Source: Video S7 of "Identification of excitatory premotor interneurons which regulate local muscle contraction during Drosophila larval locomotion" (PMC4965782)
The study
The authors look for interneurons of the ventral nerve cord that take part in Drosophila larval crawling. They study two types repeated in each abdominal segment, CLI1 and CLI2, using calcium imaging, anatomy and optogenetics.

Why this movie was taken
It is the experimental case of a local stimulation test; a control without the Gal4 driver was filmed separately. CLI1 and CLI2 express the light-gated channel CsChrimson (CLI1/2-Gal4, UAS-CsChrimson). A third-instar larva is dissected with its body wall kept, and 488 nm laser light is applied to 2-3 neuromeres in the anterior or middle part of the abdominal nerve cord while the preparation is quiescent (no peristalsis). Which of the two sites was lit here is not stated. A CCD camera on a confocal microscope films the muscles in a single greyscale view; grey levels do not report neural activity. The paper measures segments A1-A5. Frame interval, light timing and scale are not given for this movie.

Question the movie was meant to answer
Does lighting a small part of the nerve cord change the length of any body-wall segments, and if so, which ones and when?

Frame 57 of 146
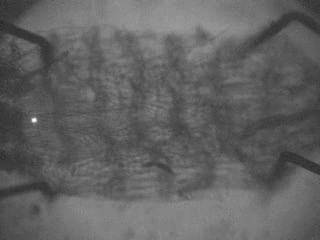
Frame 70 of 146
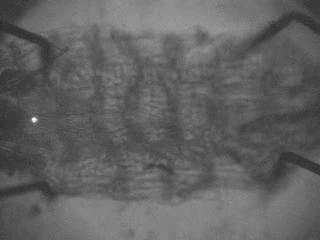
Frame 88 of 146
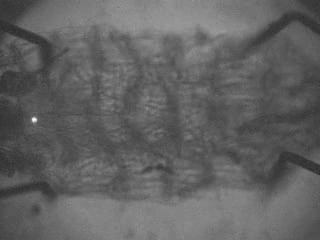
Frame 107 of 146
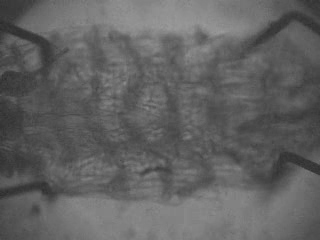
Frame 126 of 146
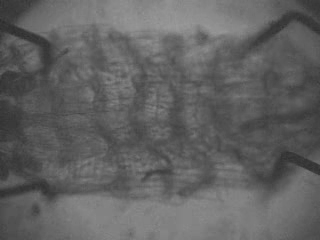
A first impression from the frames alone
Neighbouring segments trade length at the midline: the farther one re-lengthens during light, then becomes the shortest after light-off. The frames suggest the plateau is not uniform. The segment between the second and third borders narrows at the midline by about frame 57. Over frames 70-107, with the light mostly still on, it opens again to roughly its starting midline width while the segment between the first and second borders stays narrow. After about frame 112 the second border slides away from the spot: the first of these segments widens and the next becomes narrower than at any earlier time. This refines my earlier note that all responders simply stayed short. By inference, the main site of contraction shifts one segment away from the probable head end, which could be a slow, incomplete tailward (backward-type) sequence or a post-inhibitory rebound. A passive tug between mechanically coupled neighbours would also exchange length, so active drive is not shown.

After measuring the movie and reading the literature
Front segments let go, a rear one shortens
In one dissected fly larva, after light on part of the nerve cord went off, front body segments lengthened while a segment behind them shortened inside a stretch of nearly constant total length, so much of the apparent shift of contraction may be neighbouring muscles pulling on each other.

No muscle or nerve activity was recorded and there is one larva, so the cause of these length changes cannot be settled from this film.

What is seen is mostly as the first reader wrote, near the midline. The source figure identifies the far segment as A4. It shortened soon after the light came on, reopened while the light stayed on in 7 of 9 image rows with each of two trackers, and later became shorter than ever before in 9 of 9 and 8 of 9 rows. How far it reopened varies by row and method. Its flanks did not clearly reopen, so this is not a whole-segment event. Whether A4 or A5 ends relatively shortest depends on the tracker. The no-Gal4 control was stable apart from one misplaced border.

The exchange after light-off is wider than two neighbours. A3 mirrors A4 in 7 of 9 and 9 of 9 rows, and A2, nearest the spot, does so in all 6 measured rows with each tracker. In the central rows A2 changes most, from 0.72 to 1.01 of rest.

Mechanics explains much of this. From mid-light to the end the A2-A5 stretch keeps nearly the same total, 86-92% of rest, in 5 of 5 rows, so one segment's gain must be another's loss. A2's lengthening starts before A4's shortening in 8 of 11 comparisons, ties in 2 and lags in 1. By inference, A2 and A3 stretched a tense A4 and then let go. A purely passive equal split is not quite enough: A4 ends below it in 10 of 10 comparisons, though by as little as 0.02. Fresh tailward drive remains possible, but the A4-then-A5 order is not robust: at half-change it holds in 3 of 5 and 2 of 8 rows. Rebound has little support.

A caveat: borders were sliding tailward from frames 27-30, about twenty frames before the visible light, with static pins. The larva was not wholly still, and part of the first dip may be spontaneous.

The source paper plots the late exchange: in Fig. 7d A4 is shortest at 6 s while A2 and A3 recover; its text says only that contraction sometimes outlasted the light. Local premotor stimulation with local contraction is also reported elsewhere, and the larval body has been measured as viscoelastic. What is left is a caution about reading segment length as drive. Muscle calcium imaging, or cutting A4's nerves, would decide.

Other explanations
1. New drive moving tailward after light-off, incomplete backward-type sequence (about 15%). For: A4 begins before A5 at 20% of change in 5 of 5 (dark band) and 6 of 8 rows (patch). Against: at 50% of change A4 leads in only 3 of 5 and 2 of 8 rows, with A5 first in 5 of 8 by patch, so the order is not robust; A2's lengthening usually leads. Needed test, not possible here: muscle calcium.
2. Spontaneous movement overlapping the stimulus (about 12% as main cause; likely contributor to the first dip). For: drift before the spot; A4 at 0.94 before light; A4 passes 0.97 before A3 in 4 of 5 rows and A2 is last to pass 0.88 in 5 of 5 among segments that reach it, a tail-to-head order. Against: the large fast movement starts within a few frames of the spot.
3. Post-inhibitory rebound (about 2%). For: A4 is longer in light than afterwards. Against: A4 exceeds rest in only 1 of 18 row-tracker measurements mid-light (row 100, 1.06); CLIs are reported cholinergic.
4. Artefact of drift, focus, tilt or tracking (about 6%). For: soft focus, low contrast in lower rows, tracker-dependent amplitudes and A4/A5 rank. Against: static pins, both trackers agree on reopening and late shortening, control stable.

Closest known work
Nearest: PMC4965782 (source, opened): same larva; late A3/A4 exchange plotted, not discussed. Left as new: only the mid-light reopening of A4 near the midline, the near-constant A2-A5 total, and the drift before light; all from one larva.
PMC4829418 (passages read): localized light on A27h neurons in two segments of dissected larvae contracts corresponding segments. Same design; no length exchange or aftermath in those passages.
PMC9199175 (passages read): measures larval viscoelasticity and models coupled segments; makes mechanical sharing plausible, does not test this preparation.
PMC6572865 (passages read): activating intersegmental feedback neurons gave no muscle movement; different cells.
PMC8134441 (passages read): Canon neurons time relaxation in backward crawling; different cells.
PMC12463391 (search listing only): anterior Wave neurons connect to backward-locomotion circuits.

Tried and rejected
My first conclusion that A3 was the wrong partner (r=+0.08 from borders medianed over rows 105-120): withdrawn, since row by row A3 mirrors A4 in 7 of 9 and 9 of 9 rows. My first claim that A2 leads A4 in 5 of 5 rows used one fixed threshold that favours the larger change; replaced by amplitude-scaled onsets (8 of 11). Dark-band tracking at rows 140-155: tracks merged. Row 85 in both movies: shared-border slips. Borders read as B0-B2: A3 would then be the far segment, but in the central-row medians it neither regains rest width nor is narrowest late. Drift and earlier hidden light: pins still, no earlier spot step.

